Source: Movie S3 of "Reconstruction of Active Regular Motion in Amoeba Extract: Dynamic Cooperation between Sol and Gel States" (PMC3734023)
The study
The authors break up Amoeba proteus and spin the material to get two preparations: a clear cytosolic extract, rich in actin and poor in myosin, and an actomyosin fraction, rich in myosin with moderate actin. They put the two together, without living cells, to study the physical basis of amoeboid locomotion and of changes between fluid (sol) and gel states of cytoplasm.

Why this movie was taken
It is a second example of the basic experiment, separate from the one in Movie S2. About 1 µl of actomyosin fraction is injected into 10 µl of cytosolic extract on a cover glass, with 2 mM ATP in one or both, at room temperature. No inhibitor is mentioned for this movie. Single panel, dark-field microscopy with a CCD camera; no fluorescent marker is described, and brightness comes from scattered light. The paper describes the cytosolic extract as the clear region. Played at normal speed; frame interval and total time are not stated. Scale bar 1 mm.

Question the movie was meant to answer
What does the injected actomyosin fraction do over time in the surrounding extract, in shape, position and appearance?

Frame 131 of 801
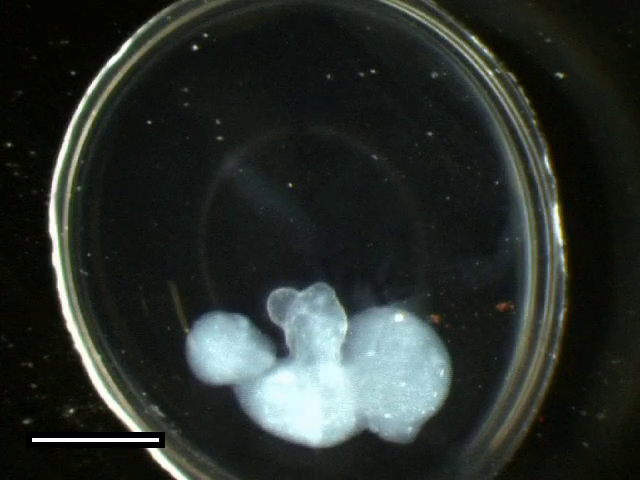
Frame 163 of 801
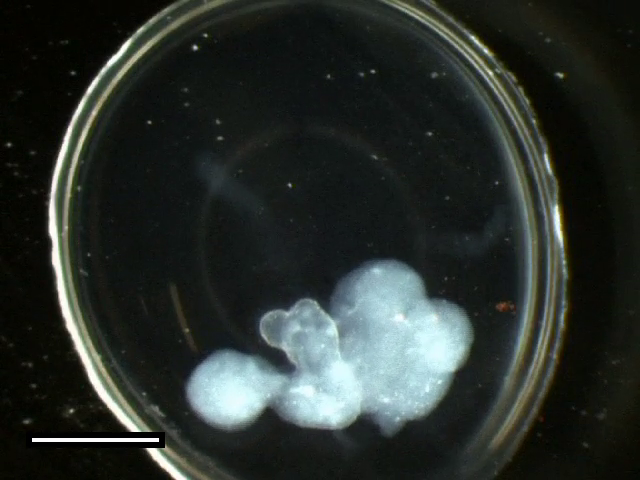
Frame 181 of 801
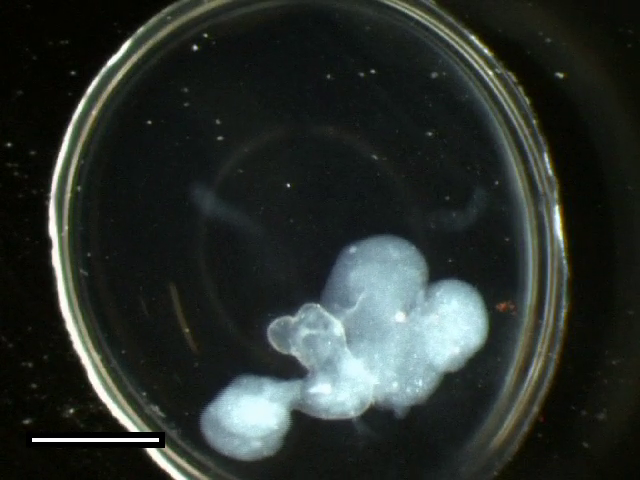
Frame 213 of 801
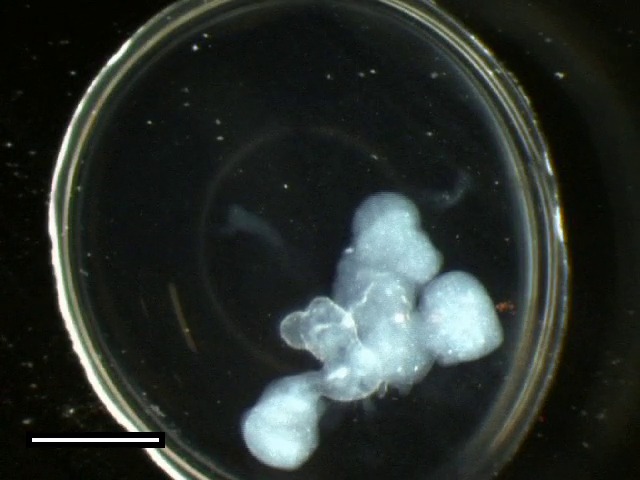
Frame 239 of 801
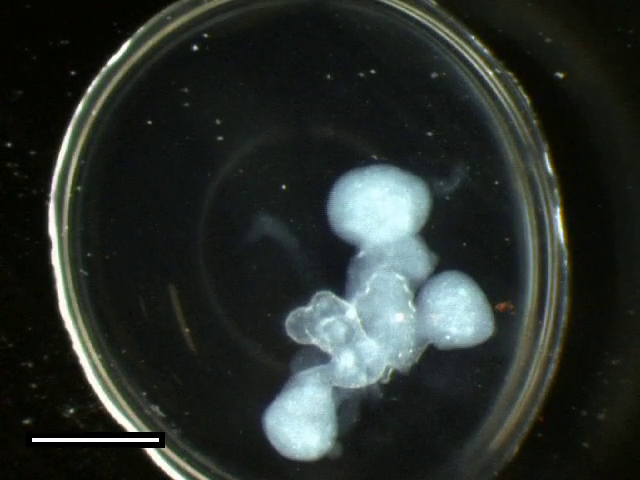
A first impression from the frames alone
A detached wisp of leaked material appears to condense by itself into a compact curl. Seen: a faint elongated wisp, roughly 0.5 mm long near frames 163–183, becomes an S-shape, then a crescent by about 285–298, a ring-like hook by about 412–458 and a small, more strongly scattering particle by about 565. Its stepwise positions make it look like one object, the one later notes called a drifting particle. Inference: a scrap with no bounded reservoir and no visible attachment may contract autonomously, separating network contraction from pressure in a sealed sac. Isolated actomyosin gels are known to contract and condense with ATP. Rolling up in flow or viewing it end-on could also shorten it.

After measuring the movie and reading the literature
Loose wisp of amoeba extract curls and condenses
In one movie, a faint loose strip of material beside the moving drop shrinks, brightens and closes from a strip into a C, a ring and then a bead, as a contracting gel might, but whether it contracts by itself or is bent by the surrounding flow was not tested.

The test that would decide this, a scrap kept alone with and without myosin inhibition, cannot be run on these movies, and the flow test that could be run was inconclusive. What follows separates what is seen from what is inferred.

When myosin-rich material is injected into actin-rich amoeba extract, the large drop contracts and throws out lobes. The paper explains this by a contracting skin that pressurises the contents. The question is whether a faint scrap outside the drop also contracts, with no sac around it.

Seen: the scrap is real and is one object. It emerges beside the droplet rim at about frames 107-125 and is followed as strip, crescent, closing C, ring and bead, later carried along the drop. It does not visibly leak from the drop, and a lobe nears or touches it at frames 209-300. In frames 321-481, with the drop away, projected area falls 37%, peak brightness rises 53%, and total scatter stays between 12.6k and 13.5k. It is not dispersing. Earlier, total scatter falls by a third, so early shrinkage is partly loss of a faint tail.

Counted over three movies, 2 of 6 loose scraps measurably shrink and brighten, both in this movie; 2 of 6 curl and round up, this wisp and a rod in Movie S2; only this one forms a ring. Against the reading, a flank patch in Movie S2 shrinks but dims, and an actin-labelled streak in Movie S4 brightens without shrinking or curling. This wisp's midline also hardly shortens during much of the curling.

Inferred: active contraction of an actin-rich scrap is the best explanation of the condensation, about 60%. For the curl, bending by surrounding flow is at least as likely as uneven contraction. The one usable tracer window shows no compression, but the wisp's outline barely shrank then; a later window with five tracers hints at compression. Tilting in depth remains possible.

The paper does not discuss the scraps, although they are visible, unmarked, in Figure S2. Free actomyosin sheets that contract, densify and buckle are known (PMC6018151). What is left is a single strip of crude extract closing into a ring in about 13 seconds, with its cause open. Placing tiny scraps alone in extract with tracer beads, in three dimensions and with inhibitors, would settle it.

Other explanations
1. Passive bending or compression by flow. For: the scrap is carried toward the rim through sheared fluid; near-constant midline while curling fits a soft passive thread; f441-481 tracers give strain -0.132±0.112/s and divergence -0.177±0.208/s, as large as the wisp's own -0.062/s, though from only 5 tracks; f321-361 (7 tracks) is -0.071±0.257/s against -0.057/s, so cannot exclude it. Against: the only usable window, f361-401 (15 tracks), shows no compression (strain -0.001±0.011/s, divergence +0.033±0.037/s), but fixed-threshold area also barely changed then; incompressible flow alone does not concentrate a scatterer in three dimensions, though it can shrink the projection. About 20% for the condensation, 50% for the curl.
2. Tilting or rolling end-on. For: keeps total scatter and shrinks the projection; depth is unseen. Against: an in-plane C visibly closes, arms traceable. About 10%.
3. Pulled by the drop through an invisible tether. For: tail and contact at f209-300. Against: condensation continues at f321-481 while moving away. Under 5% late, perhaps 25% early.
4. Aggregation or gelation without myosin. For: no ATP-free control. Against: fast shrinkage in a known contractile system (inference). About 10%.
5. Debris swap, splice or gain change. Against: continuous track; clear-field background steady, 17.6 to 16.3. The static-speck control was too noisy to use. About 2%.

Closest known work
PMC6018151 (opened at passages) is nearest: free reconstituted actomyosin sheets contract, expel fluid, densify first at the edge and buckle. Same: unenclosed gel contracts and changes shape through self-made density gradients. Differs: purified proteins, discs with rim buckling, minutes. What is left as new: a narrow strip in crude amoeba extract closing into a ring and bead within about 13 s, seen once as a ring.
PMC5067607 (opened at passages): attachment at boundaries steers gel contraction. Same: shape set by boundaries; differs: light-activated purified system, no curling scrap.
PMC7173961 (abstract only): contracting frog-egg extract networks, but confined in droplets.
PMC5077295 (abstract only): actin bundles expelled from contracting yeast rings; different geometry.
PMC3734023 (source, opened): same system, lobes only.

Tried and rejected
First two segmentations merged the wisp with drop and rim halo: f131-161, f209-300 and f499-650 not used for size claims. Static specks as brightness control: too variable, 165 to 606. Tracer fits: one of five windows usable, one had too few tracks, three had large errors. Midline after ring closure: unreliable. S2 rod brightness: saturated. S4 half-area: noisy before f57. The first reading 'leaked from the drop' and 'no visible attachment' were not upheld for the early and middle phases.

